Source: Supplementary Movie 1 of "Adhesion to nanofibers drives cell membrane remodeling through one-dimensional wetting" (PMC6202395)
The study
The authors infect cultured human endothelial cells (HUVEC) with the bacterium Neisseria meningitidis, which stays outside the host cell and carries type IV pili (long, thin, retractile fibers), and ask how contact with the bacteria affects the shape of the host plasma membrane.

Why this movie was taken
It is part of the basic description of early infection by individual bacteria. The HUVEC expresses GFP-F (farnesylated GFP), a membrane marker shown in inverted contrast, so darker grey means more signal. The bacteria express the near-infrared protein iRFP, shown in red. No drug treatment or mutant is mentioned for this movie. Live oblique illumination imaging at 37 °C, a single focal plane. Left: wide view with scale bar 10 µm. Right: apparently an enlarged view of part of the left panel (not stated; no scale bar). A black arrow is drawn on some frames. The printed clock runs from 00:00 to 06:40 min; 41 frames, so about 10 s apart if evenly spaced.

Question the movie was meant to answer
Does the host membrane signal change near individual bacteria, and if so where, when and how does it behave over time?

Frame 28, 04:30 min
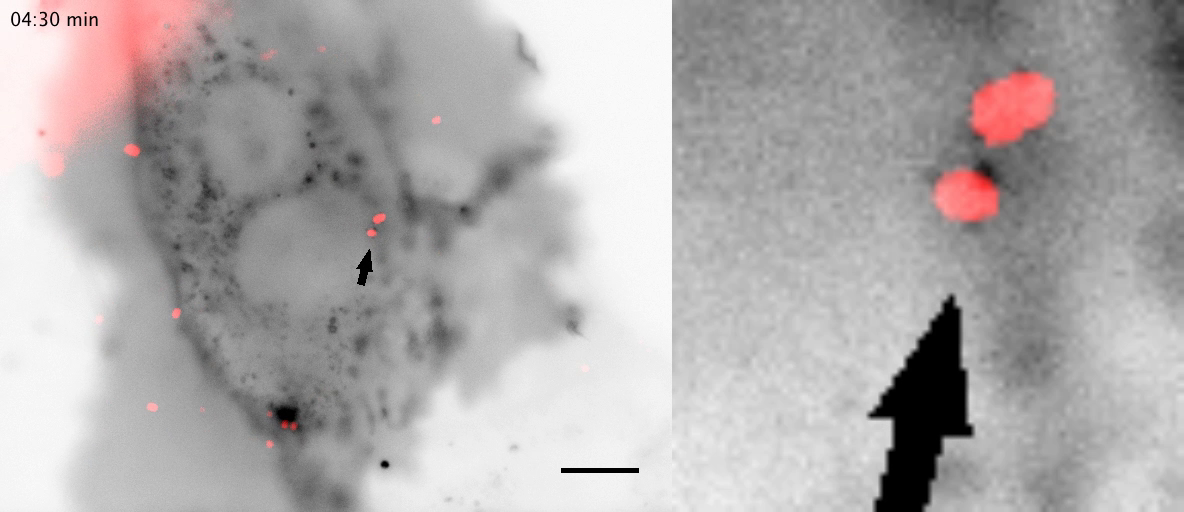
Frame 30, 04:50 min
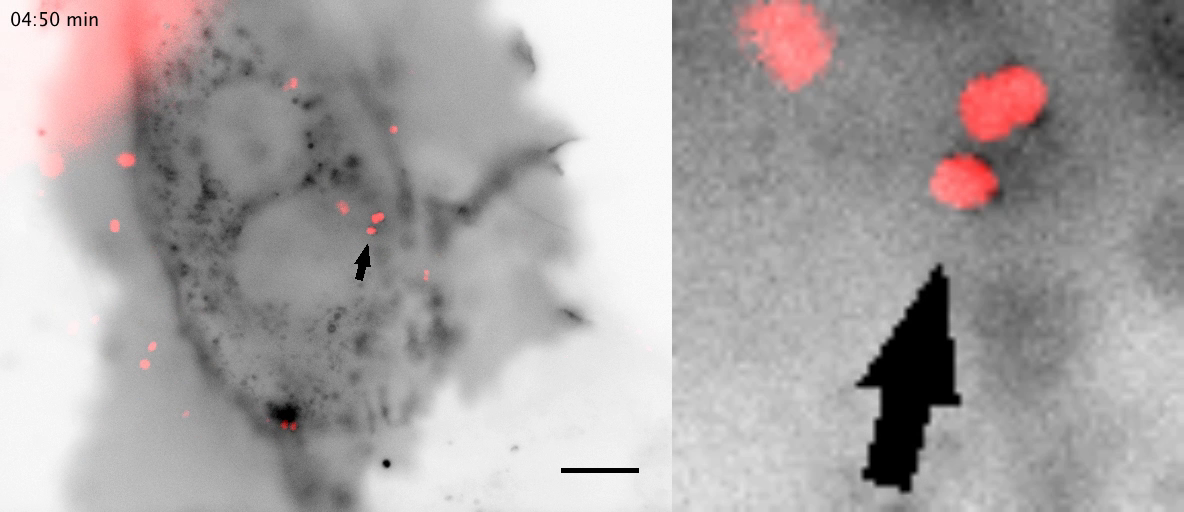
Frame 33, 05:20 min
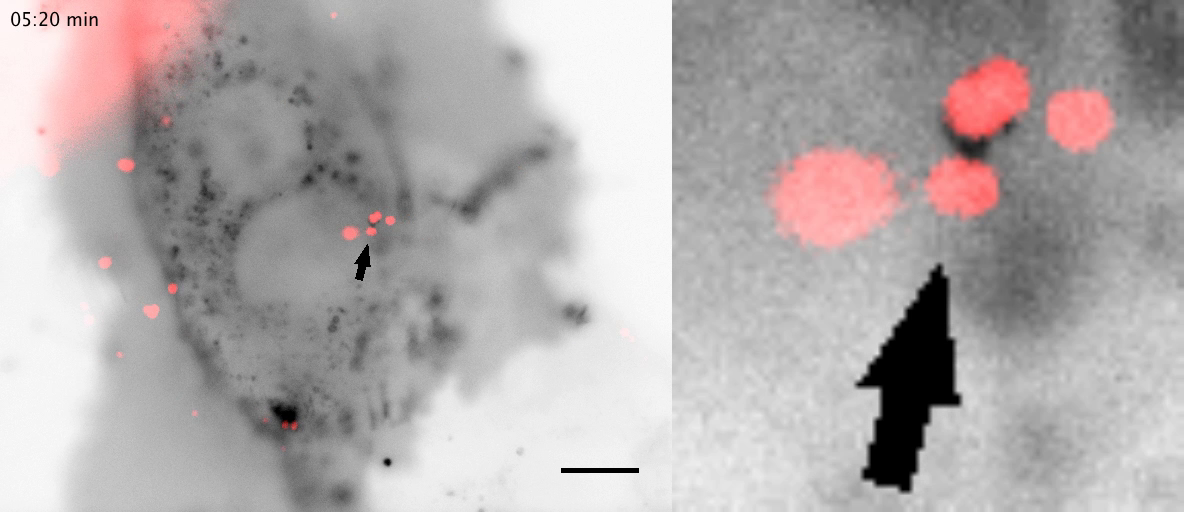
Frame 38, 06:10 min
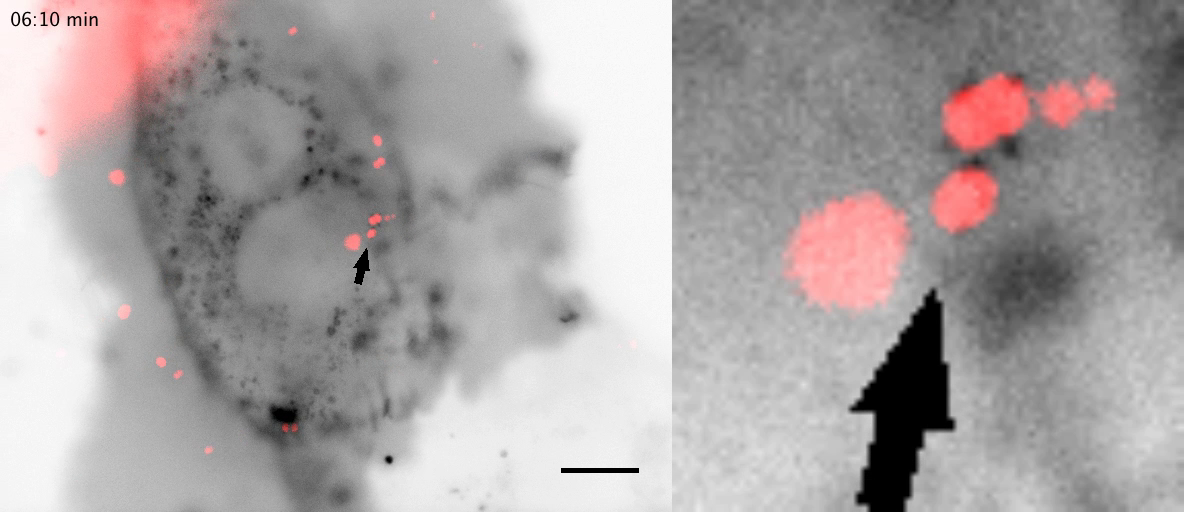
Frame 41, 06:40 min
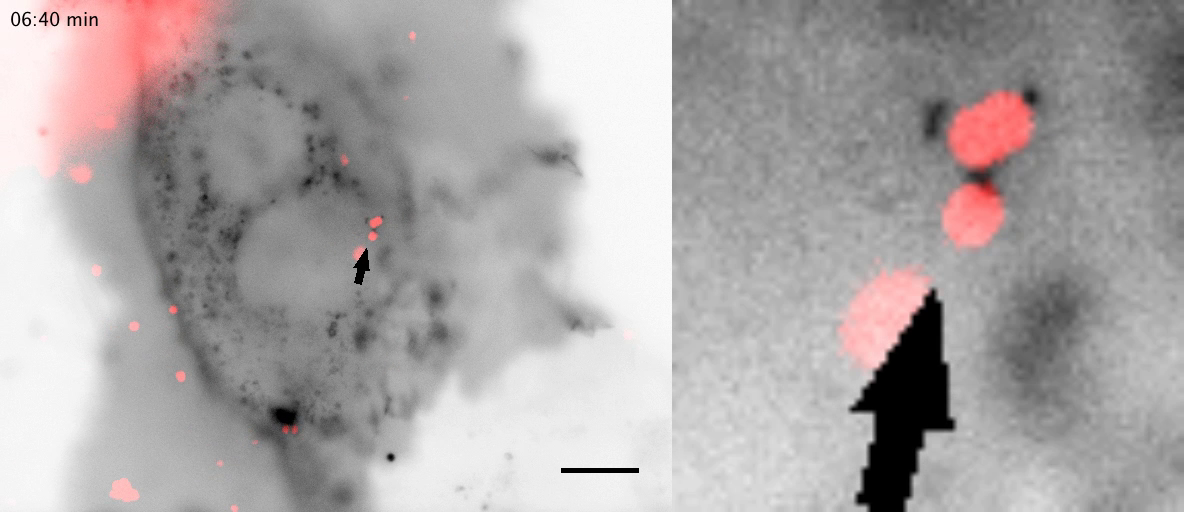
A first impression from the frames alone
The blurred newcomer swings around the rounded bacterium at a nearly constant distance, as if on a leash. Seen: from 05:20 to 06:40 the newcomer changes its bearing around the rounded bacterium by roughly 80 degrees. Their centre spacing, estimated by eye on the sheets, stays near 2.3-3.1 µm, while its distance to the diplococcus varies more (about 2.7-4.3 µm). No clear GFP-F deposit forms beneath it. Inference: a flexible link, perhaps one or a few type IV pili, may hold it to the rounded bacterium above the membrane. It would then be captured by another bacterium before touching the host, a possible step from adherent pair to aggregate. The notes recorded loose tethering but not the fixed radius or the likely anchor. The newcomer may not be the same body at 06:40, where the arrow partly hides it.

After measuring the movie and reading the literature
Loosely held bacterium keeps distance from its neighbour
In one movie, one blurred, newly arrived meningococcus wandered back and forth for 80 seconds while staying about 2.8 µm (as seen from above) from a bacterium stuck to a host cell; it was moving far too little to be free, but whether the neighbour or the host surface held it cannot be told.

No test that could identify the anchor could be run: pili are unlabelled, depth is unknown, and no other movie I opened shows a comparable newcomer. The one control available counted against the leash. What follows concerns one body in nine frames.

When meningococci settle on an endothelial cell, the next arrival could attach to the host membrane or be caught by a bacterium already there. The first reader thought the second had been seen.

The geometry is real. Over frames 33-41 the newcomer stayed 2.82 µm from the rounded bacterium (SD 0.23), while its distance to the neighbouring diplococcus ran from 2.9 to 4.9 µm (SD 0.60). Its bearing covered 77 degrees, wandering rather than sweeping. Drift is at most 0.3 µm, and leaving out any frame changes little. GFP-F beneath it was no darker than around it. Of three visitors to these adherent bacteria, only this one swung; another docked at a fixed spot and left, and the first was brief.

It was not free. A free coccus should move about 5 µm in 10 s; this one moved 1.1 µm rms. Pili of sufficient length are shown in the paper's electron micrographs, but a pilus holding this body is inference.

What it was tied to is unresolved. For the rounded bacterium: only 2-5% of nearby fixed points keep as steady a distance, and following its small movements helps (p=0.016). Against: the neighbour was chosen after looking; a random cloud of this shape is as steady about one time in twenty; steps co-vary in one axis only, and not significantly without the half-hidden last frame; without that frame the best-fitting anchor lies 0.5-1.3 µm from the bacterium. A second blurred body at the left cell edge also wandered along a narrow band, and in 4 of 7 overlapping windows an empty point fitted it more tightly than any fixed point fits the newcomer. That body lies near a large blurred bacterial mass I could not segment, so it is an imperfect control.

Fig. 1c, apparently from this recording, ends earlier, and the passages read do not mention the event. The nearest paper opened, on gonococcal clustering, already has pilus-mediated capture at micron range with delays of minutes. Only the lasting, near-constant spacing of one meningococcus on endothelium would be new.

Verdict: observation confirmed for one body; anchor and mechanism untested. Labelled pili, fast volumes and many newcomers would decide.

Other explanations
1. Held only to the host surface (pili or otherwise) near the rounded bacterium: about 50%. For: one blurred body at the left cell edge, frames 26-40, steps 0.07-2.06 µm in an elongated cloud with no steady close neighbour among the segmented bodies (nearest 3.2-21.6 µm and changing; at least 6.4 µm in 13 of 15 frames). Best empty-point SD 0.30, 0.20, 0.21, 0.13, 0.13, 0.34, 0.42 in seven overlapping windows versus 0.29 for the newcomer. Caveat: the large out-of-focus red mass near that body was excluded from the neighbour list, so it may not be truly alone. Against: 2-5% coincidence and the moving-reference gain.
2. Links to surface and rounded bacterium together: about 12%, counted inside the 40%. 
3. Free diffusion or flow: about 3%. Free-body diffusion was calculated, not measured here.
4. Different bodies in successive frames: about 3%. One similar blob in each frame, but 10 s gaps cannot exclude exchange.
5. Arrow, drift or segmentation artefact: about 2%. Leave-one-out, drift correction and circle fit do not remove the steadiness.

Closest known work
Nearest: PMC4565587 (opened, passages), N. gonorrhoeae clustering on glass and plastic. Recalls a cell actively pulled to a cluster by pili; models capture when pilus shells (1.6 µm) overlap, with waiting times of minutes and possible separation. Same: pilus-mediated cell-cell capture at micron range with delay. Left as new, if the leash were real: a meningococcus, on endothelium, held at near-constant distance without being reeled in; shown here for 1 body with the anchor unproven.
PMC8132470 (opened, passages): pili as springs, length 1.2 µm, persistence length 5 µm; model.
PMC4449605 (opened, passages): meningococcal twitching at about 1.5 µm/s with several filaments; no neighbour tether.
PMC5491521 (opened, passages): tether-confined motion of bacteria on glass, mostly under 250 nm; same idea, different surface and smaller amplitude.
PMC12647851 (opened, passages): early membrane tubes by meningococcal pili; no bacterium-bacterium leash in passages returned.
PMC2642725, PMC6224386, PMC8445170: search results only, not opened.

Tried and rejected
Red intensity as depth cue: overlay saturated. Right-hand newcomer (frames 33-38) as repeat: 1.84-1.99 µm from the diplococcus in 33-37, no swing, gone by 39, so not a repeat. Visitor of frames 24-26: too brief. So 1 of 3 visitors swung. Step correlation as proof of coupling: x only, not significant without frame 41. Blurred body at left as control: counted against the bacterial anchor. My first report placed the best anchor within 0.3 µm of the rounded bacterium in both maps; that holds only in the moving frame for 33-41, and is corrected here.

